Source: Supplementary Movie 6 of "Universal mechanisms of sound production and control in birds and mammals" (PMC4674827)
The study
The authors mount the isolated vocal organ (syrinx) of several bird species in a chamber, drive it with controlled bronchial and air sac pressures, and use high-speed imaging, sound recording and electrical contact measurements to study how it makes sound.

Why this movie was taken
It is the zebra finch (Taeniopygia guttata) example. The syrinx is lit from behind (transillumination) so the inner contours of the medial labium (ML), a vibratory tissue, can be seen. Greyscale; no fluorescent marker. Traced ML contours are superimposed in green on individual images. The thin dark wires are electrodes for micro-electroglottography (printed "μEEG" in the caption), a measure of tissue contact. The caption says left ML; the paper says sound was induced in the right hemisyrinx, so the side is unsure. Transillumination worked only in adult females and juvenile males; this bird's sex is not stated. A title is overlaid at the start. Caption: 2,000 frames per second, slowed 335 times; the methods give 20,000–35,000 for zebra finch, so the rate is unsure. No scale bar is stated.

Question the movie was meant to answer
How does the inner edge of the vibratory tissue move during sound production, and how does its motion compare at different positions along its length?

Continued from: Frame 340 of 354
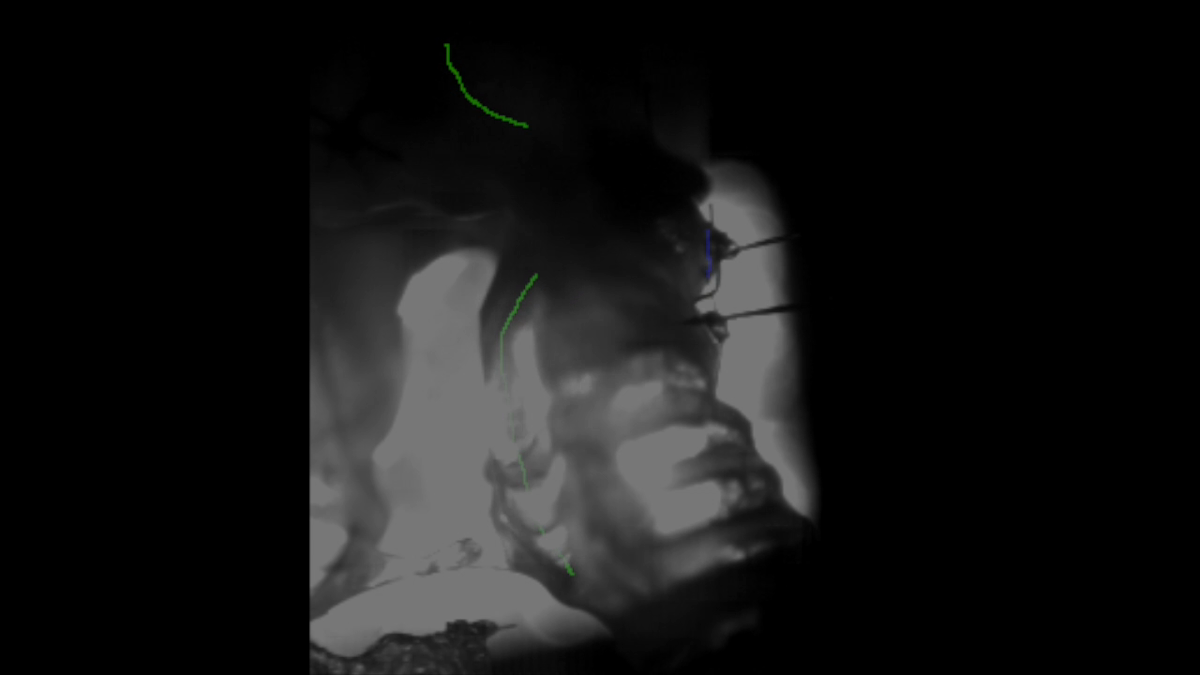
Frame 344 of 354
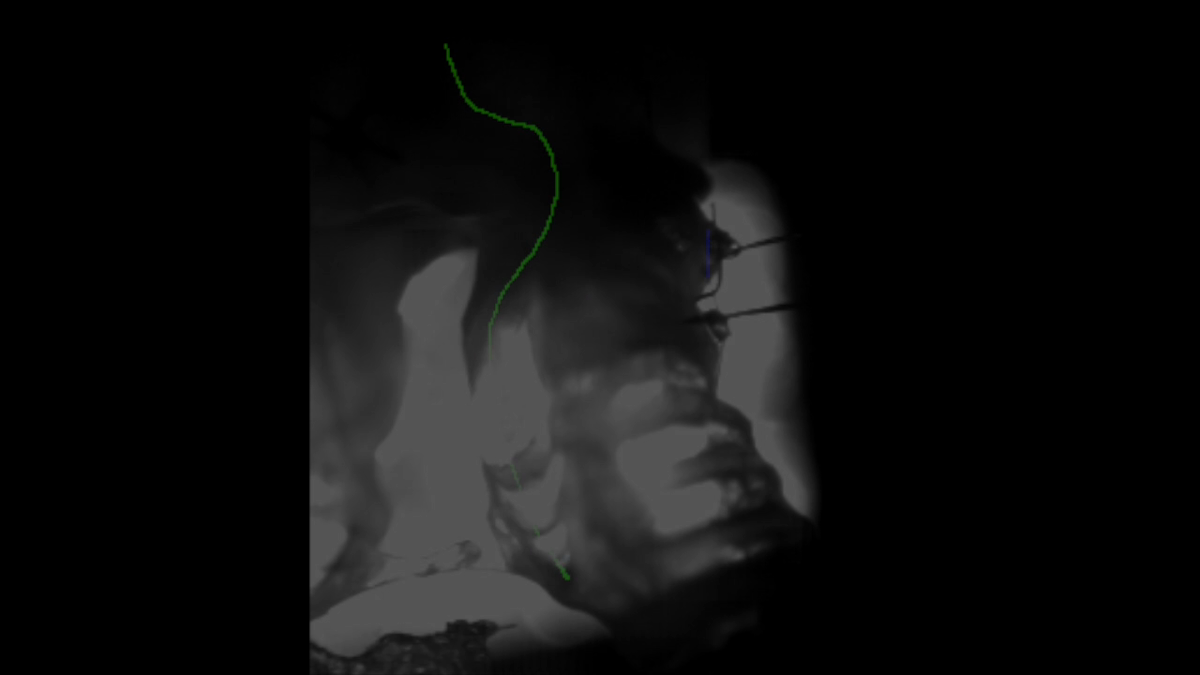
The ML's opening now reaches further toward the trachea, and the slack membrane below begins to be taken up. The thick wall beside the interbronchial gap keeps swinging medially at a nearly steady pace against an almost fixed lateral border, so the last faint fold marks fade as the airway window broadens. Only now does the small lower lobe lose its rounded knob and straighten, with little net movement, which supports slack being drawn out by the wall above. The lobes lower still remain folded, so membrane tension probably still does little to brake the opening.

At the end the traced edge is continuous again through electrode level. Just below that level it has retreated medially, while its bulge now peaks above the upper electrode and the tracheal end stays put, so the airway probably still narrows toward the trachea. The edge's return could mark lost contact, but it appears all at once in dark tissue, so improved visibility is equally plausible.

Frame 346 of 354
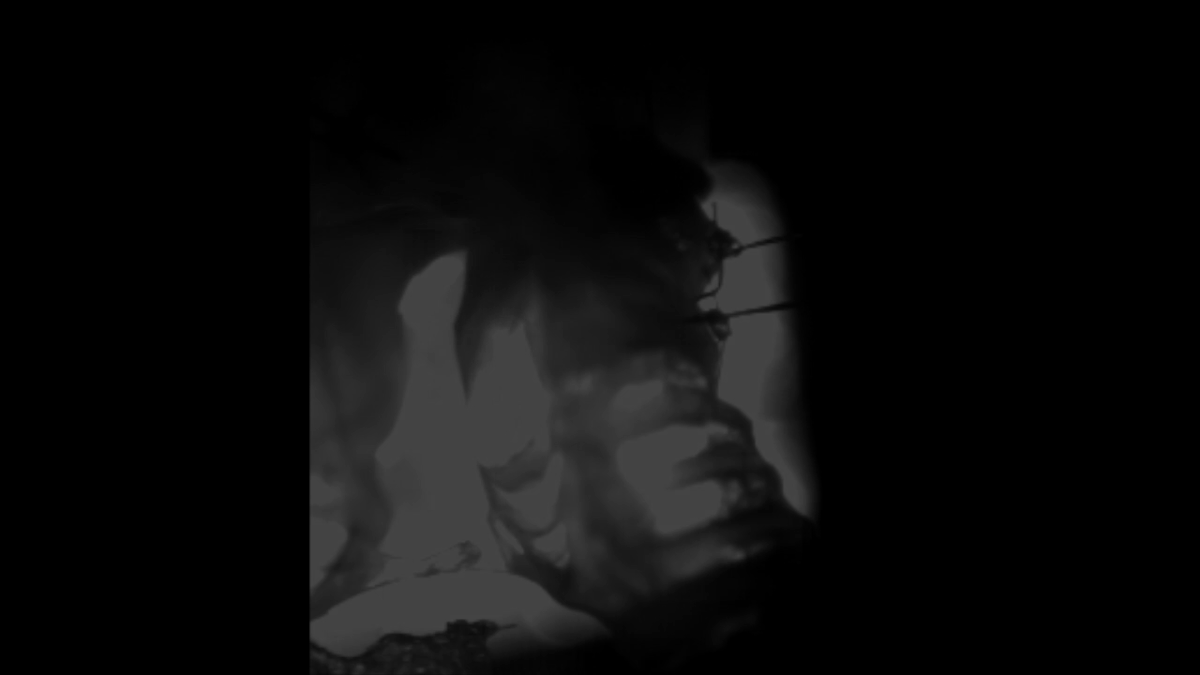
The slack membrane at the bronchial end of the ML is now being drawn out, while the upper wall is still opening. The lowest lobes, folded until now, begin to straighten: their medial outline smooths, and the small translucent pocket between the folds lengthens into a slit. This supports the idea that the membrane unrolls only when the retreating wall above takes up its slack. Elastic tension is probably starting to build there, though the remaining folds suggest it is far from taut.

The thick wall beside the apex of the interbronchial gap keeps swinging medially at a steady pace and narrows the gap. The wall further down moves only about half as far, so the bronchial part is slowing first and the phase lag toward the trachea persists. The airway's lateral border and the electrode-bearing flank stay nearly still.

The contour overlay has ended, so the tracheal part of the ML can no longer be followed, and its disappearance says nothing about contact.

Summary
The isolated syrinx has no nerve drive, so imposed pressure and airflow must move the medial labium (ML), a soft cushion anchored to a stiffer skeleton and continued below by slack membrane. The movie shows about three cycles, then replays the recording from its start with traced contours, cross-faded until about frame 273. The medial wall folds into the bronchus (frames 116–128, 173, 219–224) and reopens (133–143, 203, 251); frames 274–346 show the first two cycles again and are not independent repeats. Stages recur every 47–50 movie frames. If each is one camera frame at the printed 25,000 per second, a cycle lasts about 1.9 ms, or 520 Hz. The printed 335-fold slowing at ordinary playback would give about 200 Hz, which is less likely because isolated zebra finch hemisyrinxes start to sound at roughly 310–680 Hz (PMC7979720).

The recurrence supports self-sustained oscillation over slow collapse. Bronchial pressure probably pries the lower edge open, with elastic recoil helping. The upper tissue follows later, probably giving an airway wider upstream than downstream, a shape that in mammalian vocal folds lets flow feed energy into tissue. Pressures, sound and the μEEG signal are not shown.

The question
The movie answers this clearly in kind but only partly in amount. The ML edge does not move as one unit. Its bronchial part reopens first while tissue toward the trachea still moves laterally, so a bulge travels tracheally along the edge (traced at 302 and 328; visible untraced at 133–143, 203 and 251). The middle stretch moves most and the ends least (323). Opening spreads slowly: roughly a tenth of a cycle over the visible wall and over a quarter along the traced ML. Closure also starts low but sweeps the length in about a tenth of a cycle. Only two cycles are traced, and gaps in the trace and dark tissue limit these estimates.

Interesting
1. The edge is S-shaped in both traced closures, but differently. In the first (274), the tracheal part moves ahead of the stretch below it; in the second (323), a tracheal bulge is left over from an unfinished opening. A second vibration mode, cycle-to-cycle variation or tracing error could explain this. I am fairly sure of the shape and unsure of its cause. Mode decomposition of contours over many cycles and pressures would test it.

2. The membrane below the ML crumples at closure and unrolls only after the thicker wall has retreated (219, 340–346). It may leave early opening nearly unresisted, then brake it, explaining the dwell of about a sixth of a cycle near full opening. The folding is clear; the braking is a guess. Stretching the membrane, or changing interbronchial air sac pressure, should alter the dwell.

3. The electrode-bearing flank tilts quickly inward at each closure, by about an eighth of the ML's excursion, and drifts slowly outward during opening (128, 224, 251, 302, 323). The lateral side may be drawn in by falling pressure or by tissue links, and so take part in the vibration. I am sure of the motion and unsure of the cause. Tracking flank markers alongside pressure and μEEG, then fixing the flank, would help separate these.

